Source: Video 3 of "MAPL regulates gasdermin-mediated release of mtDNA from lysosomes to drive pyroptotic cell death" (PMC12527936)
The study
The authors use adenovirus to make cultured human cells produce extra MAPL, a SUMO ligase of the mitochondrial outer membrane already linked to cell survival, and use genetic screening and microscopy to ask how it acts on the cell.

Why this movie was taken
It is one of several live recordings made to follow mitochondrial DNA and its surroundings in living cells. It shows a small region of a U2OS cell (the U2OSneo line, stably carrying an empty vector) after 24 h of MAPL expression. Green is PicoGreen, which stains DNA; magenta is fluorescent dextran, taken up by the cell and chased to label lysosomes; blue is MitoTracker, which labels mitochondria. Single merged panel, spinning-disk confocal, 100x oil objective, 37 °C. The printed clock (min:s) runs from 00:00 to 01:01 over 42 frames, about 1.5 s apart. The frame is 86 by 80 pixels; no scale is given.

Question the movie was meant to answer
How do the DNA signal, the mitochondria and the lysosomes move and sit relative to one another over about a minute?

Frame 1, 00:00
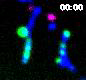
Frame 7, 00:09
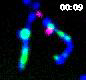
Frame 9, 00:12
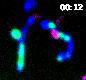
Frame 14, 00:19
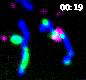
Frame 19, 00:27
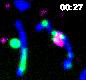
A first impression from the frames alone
A very large DNA body moves from the side of its mitochondrion to a clearly separate position without a lysosome touching it. Seen: the body is far larger than the arc's nucleoids and follows its tubule to about 00:34. It fades, then reappears blurred with a clear gap from the tubule by 00:49. Faint MitoTracker lies with it in several later frames, and no dextran touches it. Inference: a DNA-rich mitochondrial compartment may have budded or torn off, which would be an exit route separate from the docked lysosomes. An out-of-focus neck, or an unrelated body entering focus, remains possible because it was nearly invisible at 00:42-00:43.

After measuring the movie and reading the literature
A DNA-loaded mitochondrial bulb drifts out of focus
In one cell, one large round DNA-packed piece of mitochondrion dims, most likely by moving out of the focal plane, and comes back faint and apart from its tubule, but the movie cannot show that it was cut off or that its DNA left the mitochondrion.

This is one body in one cell, and the tests that would settle detachment, a z-stack and an outer-membrane marker, cannot be run on it.

The body is real and large, 10-11 pixels or about 0.7 µm at most, against much smaller DNA spots on the neighbouring arc. It is mitochondrial: MitoTracker lies in it, and the paper's split channels show it as a side bulb. Green leaking into blue is unlikely, because in frame 8 the body is strongly green with almost no blue. That frame also shows that the colours are offset in time or depth.

For 28 frames it stays 11-12 pixels from the tip of the tubule's DNA rod, though its steps match the tip's only moderately. In frames 34-42 the distance is 19-26 pixels. Dimming in frames 23-29 looks like movement in depth: green and MitoTracker change together (Spearman 0.93; 0.94 on frame-to-frame changes) and rebound together at frame 27, while the rod stays bright. Later evidence is weaker. In frames 34-42 the changes correlate at only 0.40, not significant, and green is higher relative to MitoTracker than before, although early green was clipped. I still judge it the same object at about 85%, since signal stays above dark controls in every frame and size is similar.

In MitoTracker the bulb joins the tubule in 16 of 16 frames 9-24. It is clearly separate in frames 36, 38 and 39, probably in 37 and 41; frame 34 is still joined. The gap is thus clear from 00:52, slightly later than reported. Blur cannot tell joined from touching, no neck was seen to break, and the late body is too dim to show a thin one. It may have been a separate small mitochondrion all along: Video 1 holds a similar round body that stands apart throughout, while the DNA focus released there is small. None of the three other movies repeats the departure. One dextran spot came within about 2 pixels, below resolution, without overlap.

Fig. 4e shows the body unmarked, and the passages read do not discuss it. Only 2 of 38 peer-review pages were viewed; one reviewer asked for membrane markers and 3-D views of the same process. DNA-clustered mito-bulbs are the nearest known object (PMC7993880).

So the observation holds. 'DNA-rich mitochondrial compartment' is supported, 'budded or torn off' cannot be decided, and 'separate exit route' has no support.

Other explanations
1. True scission of the bulb between 00:34 and 00:52: about 20%. For: bulb joined in blue in frames 9-24, gap in 36, 38, 39, distance to rod tip doubles. Against: no neck seen to thin or break; it would have happened out of focus; blurred contact cannot tell joined from touching; late green is 5-33% of the clipped early level, so a thin neck would not show.
2. Different body coming into view: about 12%. For: faint frames 29-33 and the changed green/blue ratio. Against: signal never reaches dark level, continuous path, similar size.
3. DNA loss or bleaching with the body staying in plane: about 2%. Against: MitoTracker falls with it, both rebound at frame 27, rod stays bright.
4. Free DNA or a small vesicle: about 1%. Against: MitoTracker present, about 0.7 µm. The focus released in Video 1 is about 5 px and green without MitoTracker above background by eye.
5. Colour leak making false MitoTracker: not counted separately, unlikely. Frame 8 is strongly green with almost no blue. That frame also shows a colour offset in time or depth, so colour offset alone is not separation.

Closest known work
Nearest: PMC7993880 (opened, passages). Swollen mitochondria with clustered nucleoids ('mito-bulbs') in A549 cells, lasting over 4 h; the authors report no fission of them. Same kind of object; no MAPL, no departure from a tubule. What is left as new: one such bulb in a MAPL cell that ends apart from the tubule, without proof of scission.
PMC12527936 (source, opened): same body in Fig. 4e, plus small DNA-bearing MDVs; does not discuss the bulb in the passages read.
PMC10017517 (opened, passages): SNX9-dependent TOM20-/PDH+/DNA+ MDVs, about 0.45 µm. Same idea of DNA leaving with matrix protein; other trigger, and defined by a marker this movie lacks.
PMC9640553 (opened, passages): nucleoids passed to VPS35 endosomes after mtDNA damage; no detached bulb in the passages read.
PMC5595809 (opened, passages): its 'detachment' is nucleoid from nucleoid.
PMC7478960 (abstract opening only, not opened): nucleoid transport by dynamic tubulation.

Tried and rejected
Bleaching and whole-field defocus (rod stays bright). Duplicate frames (none). Green-to-blue leak (frame 8). Noise in frames 29-33 (dark discs). Shared decay as the cause of green-blue coupling (frame-to-frame changes still agree in 23-29, not significantly in 34-42). Dextran on the body (ring is a compression edge). First neck test dropped because its ray ended inside the body's blur, replaced by the joining-threshold test, itself unusable in frames 8, 25, 29-33, 40 and 42. Absolute DNA content not measurable because of clipping.

